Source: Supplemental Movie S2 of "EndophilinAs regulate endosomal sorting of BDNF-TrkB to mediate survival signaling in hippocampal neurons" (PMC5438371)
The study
The authors ask whether the three EndophilinA proteins, known for their role in endocytosis at the plasma membrane, also act on endosomes that carry the receptor TrkB after it is activated by its ligand BDNF. They use neurons and fibroblasts from mice lacking all three EndophilinAs.

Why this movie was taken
It is one of a pair, without and with BDNF; this is the BDNF one. Cultured mouse embryonic fibroblasts from triple knockout mice were co-transfected with EndophilinA2-GFP (green) and Rab7-RFP (red, a marker of late endosomes); overlap appears yellow. Cells were stimulated with BDNF (100 ng/ml) for 30 minutes, then filmed live by TIRF microscopy (100x objective), which shows mainly the part of the cell near the glass. Single merged panel, 76 frames. The movie legend gives 5 s per frame; the methods say 10 s intervals over 5 min, so timing is unsure. No clock, labels or scale bar are visible.

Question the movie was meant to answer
How are EndophilinA2 and Rab7 signals distributed relative to each other, and how do they move over time, in cells given BDNF?

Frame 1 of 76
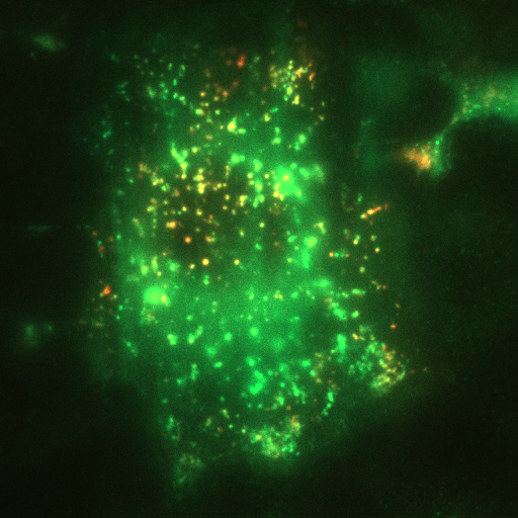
This fibroblast lacks its own EndophilinAs, so the only EndophilinA in it is the tagged EndophilinA2 put back by transfection. EndophilinA2 binds curved membrane through its BAR domain and recruits dynamin and synaptojanin through its SH3 domain, which is how it helps endocytic buds form, pinch off and uncoat. Rab7 marks late endosomes, which mature from early ones, travel on microtubules and deliver cargo to lysosomes. The movie asks whether EndophilinA2 also sits on these later carriers 30 minutes after BDNF is added. TrkB is not labelled, so how much of it this fibroblast has, and where it is, cannot be seen.

At this moment EndophilinA2 is split between a diffuse, probably cytosolic pool and many discrete structures. Numerous round puncta in one half of the cell body carry both EndophilinA2 and Rab7, as do dense patches at several cell margins. In the opposite half, blobs and short tubules carry mostly EndophilinA2; these could be endocytic sites, earlier endosomes or overexpression clusters. Relatively few puncta are dominated by Rab7, mainly toward the edges. About seven in ten Rab7 puncta have an EndophilinA2 punctum at the same place, against fewer than one in ten expected by chance, so crowding alone does not explain the overlap. Vesicles docked closer than the resolution limit would still look merged. Shared movement over the coming frames would be stronger evidence that both proteins sit on the same organelle.

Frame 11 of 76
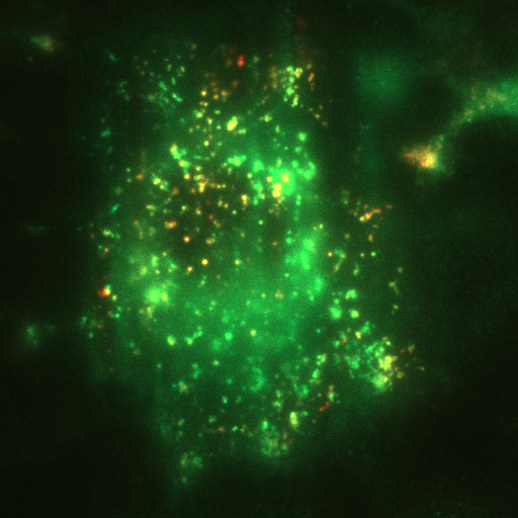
The endosomes are behaving as two populations, a nearly anchored one and a mobile one. Over these ten intervals, many round puncta carrying both EndophilinA2 and Rab7 in the central cell body hold their positions and keep both proteins. Persistent pairing makes chance overlap less likely there, but without movement it cannot rule out two organelles lying side by side. These endosomes are probably tethered or between motor-driven runs.

Toward the periphery, carriers rearrange from frame to frame. Rab7-rich elongated structures change shape or appear near the edge, some with EndophilinA2 along or beside them, as expected of late endosomes being pulled along microtubules. If the two channels were taken in succession, fast vesicles would look falsely separated.

Several EndophilinA2-rich blobs and tubules in the opposite half fade or break up, and the marginal patch beyond them loses about a third of its EndophilinA2 signal while the whole cell loses less than a tenth, so bleaching is not the main cause. A neighbouring patch nearly keeps both signals. Membrane leaving the TIRF layer, remodelling or EndophilinA2 unbinding could each explain the local loss.

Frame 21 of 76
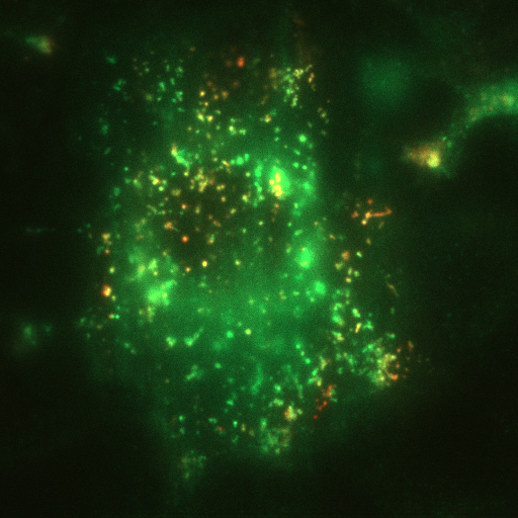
The same split persists, and two endosomes now give better evidence that EndophilinA2 can share a late endosome with Rab7. In the central body, one round double-positive endosome, anchored until now, drifts to one side, then swings back by about its own width over the last five intervals, and both signals move together. Two organelles lying side by side would have to be firmly docked to do this. Its neighbours barely move, so it is probably on a loose tether.

Near the cell's side margin, a Rab7-rich tubule straightens and lengthens while one end keeps both proteins and the shaft stays mostly Rab7. This suggests EndophilinA2 occupies part of the membrane rather than coating it evenly, though a second vesicle docked at that end would look alike. Pulling by motors on microtubules probably draws out the tubule.

Between this margin and the cell body, mixed puncta regroup within one or two frames, too fast to track individually. Nearby, rounded EndophilinA2-rich blobs give way to a chain of smaller puncta and short rods, consistent with remodelling or fission, but also with exchange of vesicles through the TIRF layer. Close to the lower margin, late in the interval, a string of Rab7-rich membrane becomes prominent beside an EndophilinA2-rich patch, so here the two proteins lie next to each other rather than together.

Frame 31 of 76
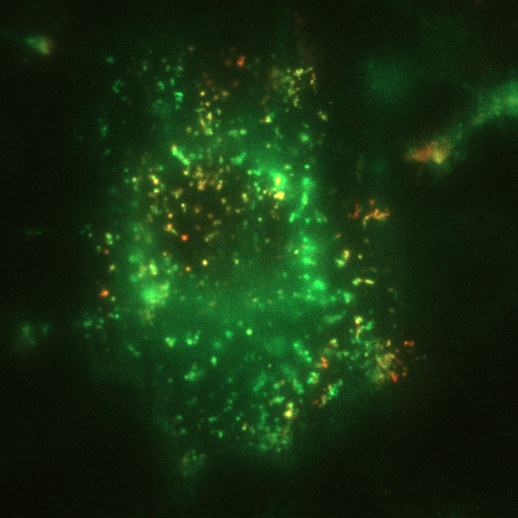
Late endosomes near the side margin keep being reshaped, and membrane carrying both EndophilinA2 and Rab7 goes through a cycle of gathering and stretching. In the strip between this margin and the cell body, a few separate mixed puncta come together into one compact carrier over about five intervals. It then puts out a short rod, and by the end the rod lies beyond it with only a faint gap or thin link between, both proteins on each piece. This could be one endosome formed by fusion and then being drawn apart, or docked vesicles sliding along one track; the earlier convergence of separate puncta makes the second reading hard to dismiss. The Rab7-rich tubule nearby branches and becomes kinked while reaching about as far as before, as if motors were pulling its membrane in competing directions.

Along that flank of the cell body, hazy EndophilinA2-rich blobs give way to strings of discrete puncta and a short tubule. EndophilinA2 may be tubulating or dividing this membrane, but membrane settling closer to the glass would also sharpen it.

Several double-positive endosomes in the central body hold nearly the same places, a pairing of about thirty intervals.

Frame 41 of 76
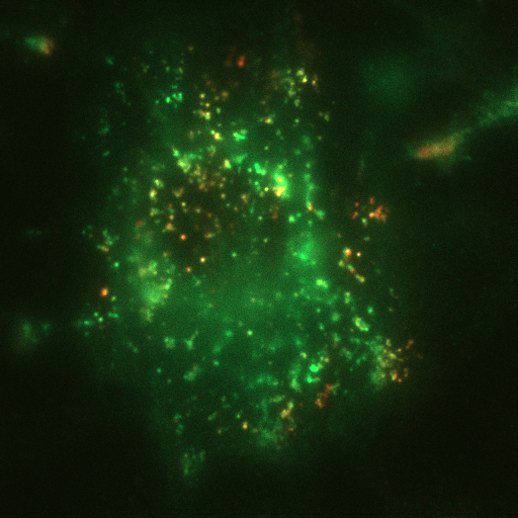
Rab7 membrane at the side margin is drawing in rather than extending. The branched, Rab7-rich tubule compacts into a smaller branched cluster, and the double-positive bead at its inner end comes away as a separate punctum, consistent with fission, although a link leaving the TIRF layer would look similar.

In the adjacent strip, the two pieces of the double-positive rod rejoin, then shorten and bend. Within the last two intervals they swing into a chain, at first double-positive, then with alternating Rab7-rich and EndophilinA2-rich spots. Motion between the two channel exposures probably splits the signals. A lone round punctum beside the chain supports this: it wanders by more than its own width with both proteins aboard, and its Rab7 and EndophilinA2 sides change places as it moves.

In the central body, the endosome that swung earlier moves most of its width within about four intervals while nearby ones shift much less, and both proteins go with it again, direct support for a shared organelle.

On the flank, one EndophilinA2-rich group that had looked punctate blurs into haze again, so its earlier sharpening need not have been lasting tubulation or division; membrane moving toward and away from the glass would also explain it. Farther along this flank, a thin mixed link starts to project from EndophilinA2-rich membrane and reaches an EndophilinA2 punctum in the last few intervals, while a Rab7-rich spot brightens at its base.

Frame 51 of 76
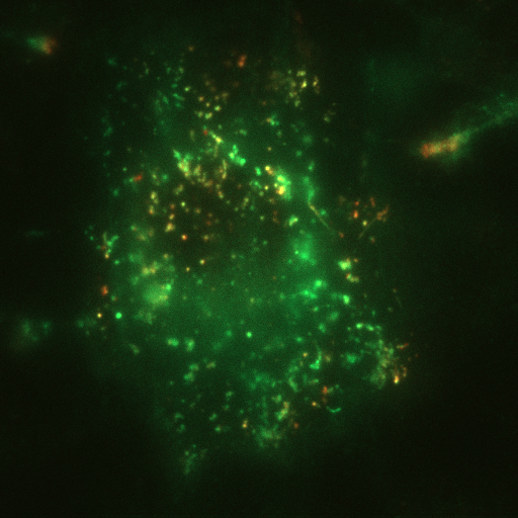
Two kinds of endosomal tubule grow in this interval, one carrying both proteins and one carrying almost only EndophilinA2. On the flank of the cell body, Rab7 from the bright spot spreads along the thin link within one or two intervals, making a mixed stalk beside the EndophilinA2 punctum. The stalk lengthens, changes little for a few intervals, then extends past the punctum as a thin thread. Both signals run along its main shaft, better evidence for a shared membrane than round spots give. Pulling by microtubule motors probably stretches it; EndophilinA2 could stabilise the curvature or simply bind a tubule already formed.

Near the lower margin, a curved EndophilinA2 tubule appears within one interval at the end of the Rab7-rich string. In four or five intervals it grows to about four times the width of a round endosome. At first its base is mixed and its far part is nearly free of Rab7; then the Rab7 string shrinks and a gap opens at the base. EndophilinA2 may be coating a tubule sorted out of a late endosome, though an invagination of the plasma membrane that happens to lie beside the string would look similar.

The side-margin cluster also sends a fainter tubule toward the cell body, so its membrane is still continuous. Between these places, the chain of alternating spots gathers into compact, mostly double-positive clusters, as one recoiling carrier or as regrouped vesicles. Several central endosomes remain nearly anchored.

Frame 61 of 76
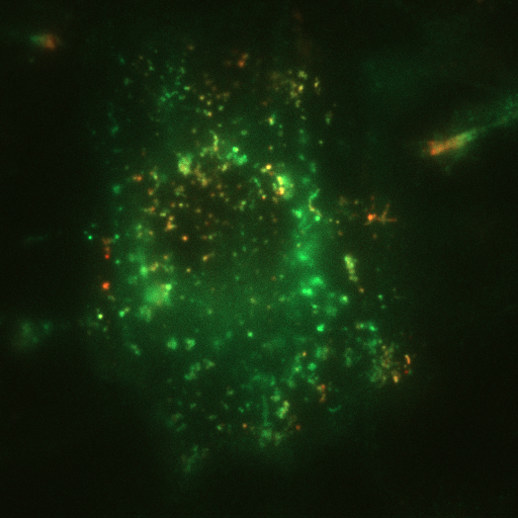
The tubule drawn from the flank of the cell body recoils: within one interval its thin outer shaft is gone, leaving a short, hooked stalk. That stalk then bends and straightens but still carries both EndophilinA2 and Rab7, which strengthens the case for a shared membrane. Loss of motor pull or scission of the tip could explain the shortening. A faint punctum carrying both proteins sits where the tip had been over the next few intervals and then brightens; it is a candidate cut-off fragment, though a passing vesicle cannot be excluded.

The curved EndophilinA2 tubule near the lower margin stays in place, now separated from the Rab7 string and with almost no Rab7. Its middle thins so that mostly its two ends show, and it dims, so EndophilinA2 can hold on membrane of this shape for many intervals without Rab7.

In the adjacent strip, the compact double-positive clusters line up into a rod midway through the interval, and the rod persists. This cycle of rod, chain, clusters and rod suggests repeated stretching and recoil, or vesicles regrouping along one track.

At the side margin, the faint inward tubule disappears early. A few double-positive puncta then meet the cluster there, and late in the interval they form a bright hub beside radiating arms. Rab7 dominates the hub, but EndophilinA2 is present in it and in the arms, at levels not far below those of the flank stalk.

Most central endosomes stay anchored, but one round double-positive punctum elongates, with both signals along it.

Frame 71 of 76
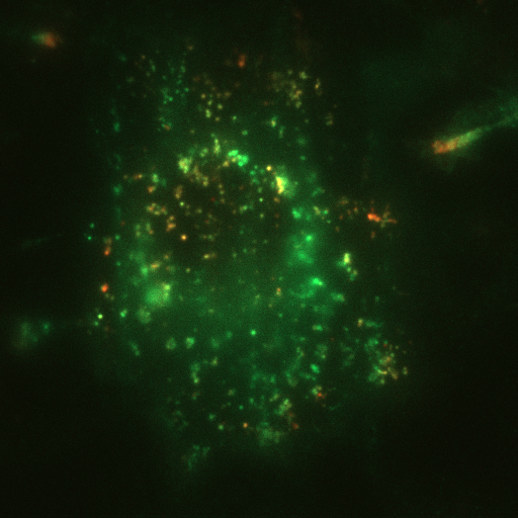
The flank stalk is cut down from both ends. Its hook straightens over the first few intervals; midway, its base parts from the EndophilinA2-rich membrane it grew from, and its far part gives way to a few small puncta, some still carrying both EndophilinA2 and Rab7. A short stub with both proteins survives to the end of the interval. EndophilinA2 on the shaft therefore did not keep this tubule stable. Scission would fit: in other fibroblasts, losing EndophilinA2 leaves endocytic tubules uncut at the plasma membrane [PMC7725609]. Dynamin is not labelled here, though, and thin links leaving the TIRF layer would look similar.

In the adjacent strip, the rod shortens gradually, then late in the interval resolves into a compact double-positive head with smaller puncta trailing from it, and a patch of mainly EndophilinA2 membrane begins to spread from the side of the head. Both proteins have stayed together through another change of shape, though vesicles regrouping on one track remains possible.

At the side margin, the Rab7-rich hub lengthens into a short bar while its arms rearrange: one shortens, another appears and partly retracts, and their total signal does not fall. Near the lower margin, the curved EndophilinA2 tubule fades almost to background. A string of EndophilinA2-rich puncta below the flank appears early and disperses within a few intervals, with little Rab7, so it is probably a different compartment. Most central endosomes stay anchored with both proteins.

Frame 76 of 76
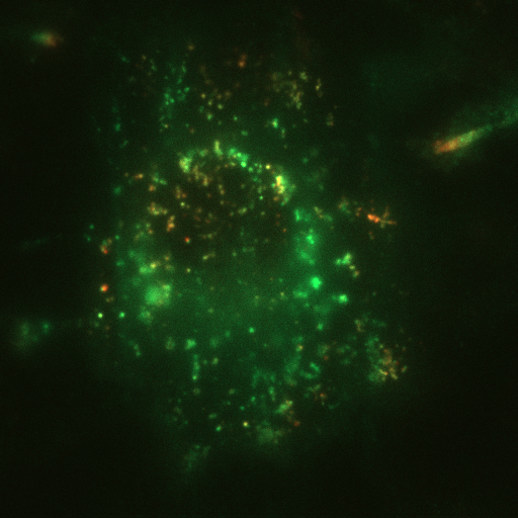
Membrane rich in EndophilinA2 is gathering on the flank of the cell body, and one late endosome gives clear evidence of shared movement. An irregular blob with a curved arm rounds into one bright spot within two or three intervals and then holds, its arm separating later. A smaller neighbour also brightens late. Both carry little Rab7, so they are probably earlier endosomes or EndophilinA2 clusters; membrane moving closer to the glass would also brighten them.

In the central body, a double-positive endosome that had held its place for most of the movie moves nearly two of its own widths within about four intervals, with Rab7 and EndophilinA2 travelling together, then springs partway back in the last one. A loose tether or a brief motor-driven run would do this, and such a path makes chance overlap very unlikely. Its balance between the two proteins varies no more than it did while it was still.

In the adjacent strip, the mainly EndophilinA2 side arm of the double-positive head extends, and by the last two frames the head itself carries relatively less Rab7, while the trailing puncta keep both. The Rab7-rich hub at the side margin remains branched, with some EndophilinA2.

Overall, EndophilinA2 shares many late endosomes with Rab7, often through movement and reshaping, but each protein also occupies membrane without much of the other. Whether BDNF causes this requires the unstimulated movie.

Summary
This fibroblast makes no EndophilinA of its own, so the reintroduced EndophilinA2 reports where the protein can bind membrane after 30 minutes of BDNF. Timing is uncertain: frame 76 falls about 6 min after the start at 5 s per frame, or 12.5 min at 10 s.

From frame 1, many late endosomes carry both EndophilinA2 and Rab7. Most in the central body stay nearly anchored, while peripheral membrane is repeatedly reshaped, probably by microtubule motors. A Rab7-rich tubule extends at the side margin by frame 21 (100 or 200 s), compacts into a branched cluster by frame 41 (200 or 400 s) and becomes a hub with arms by frame 61 (300 or 600 s). Nearby, double-positive membrane cycles between rod, chain and cluster. A double-positive flank tubule starts around frame 38, is longest at frame 51 (250 or 500 s), recoils in the next interval and is reduced to a stub by frame 71 (350 or 700 s). A tubule with almost only EndophilinA2 grows from frame 42 at the end of a Rab7-rich string and fades by about frame 66. EndophilinA2-rich membrane gathers on the flank by frame 76. The overall dimming is probably bleaching; EndophilinA2 fades faster than Rab7, so a slow drift toward Rab7 is not evidence that EndophilinA2 leaves endosomes.

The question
The movie answers the question for one cell. The two distributions overlap substantially but incompletely: in sampled frames throughout, about seven in ten Rab7 puncta have an EndophilinA2 punctum at the same place, against fewer than one in ten by chance, while EndophilinA2-rich and Rab7-rich membranes also persist separately. Shared movement is directly supported. One central endosome moves by up to its own width with both proteins (frames 16–21 and 37–41), another by nearly two widths (frames 71–75), and a lone peripheral punctum wanders with both (frames 32–41). Both proteins also occupy the flank tubule as it extends, recoils and bends. Fast carriers could not be tracked, and delay between channels probably splits some of them.

In the paired movie without BDNF, the same count finds only about one or two Rab7 puncta in ten with EndophilinA2, little above chance. That fits an effect of BDNF, but it is one cell per condition and EndophilinA2 is brighter in this one. In the equivalent EndophilinA3 movies, overlap starts near seven in ten both with and without BDNF, so overlap of an EndophilinA with Rab7 does not always need added BDNF. TrkB is unlabelled, so a link to its endosomes is not shown.

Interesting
First, an EndophilinA2 tubule arises beside a Rab7-rich string near the lower margin, becomes nearly free of Rab7 and stays after the string shrinks (frames 42–66). It could be membrane sorted out of a late endosome, or a plasma-membrane tubule lying alongside; in other fibroblasts EndophilinA2 is needed to cut endocytic tubules [PMC7725609]. I am sure of the tubule, less of its origin. Filming both channels at once with a retromer marker and a plasma-membrane dye would test it. The side-margin hub contrasts with it: Rab7 dominates there, yet it carries EndophilinA2 at a level near that of the flank stalk.

Second, a neighbouring cell's process changes from broad and curved to narrow and straight while its tip draws back through the movie (most of the straightening falls in frames 21–41), with Rab7 concentrated toward its tip and EndophilinA2 toward its shaft by the end. Lost adhesion or retraction could cause this and pack late endosomes there. The shape change is clear, the cause a guess; adhesion and microtubule markers would help.

Third, by frame 76, EndophilinA2-rich and double-positive membranes form an arc along one side of a region with little diffuse EndophilinA2. This may be organelles gathering around the nucleus, but bleaching could make the arc stand out. Confidence is low; a nuclear stain and confocal stacks would test it.

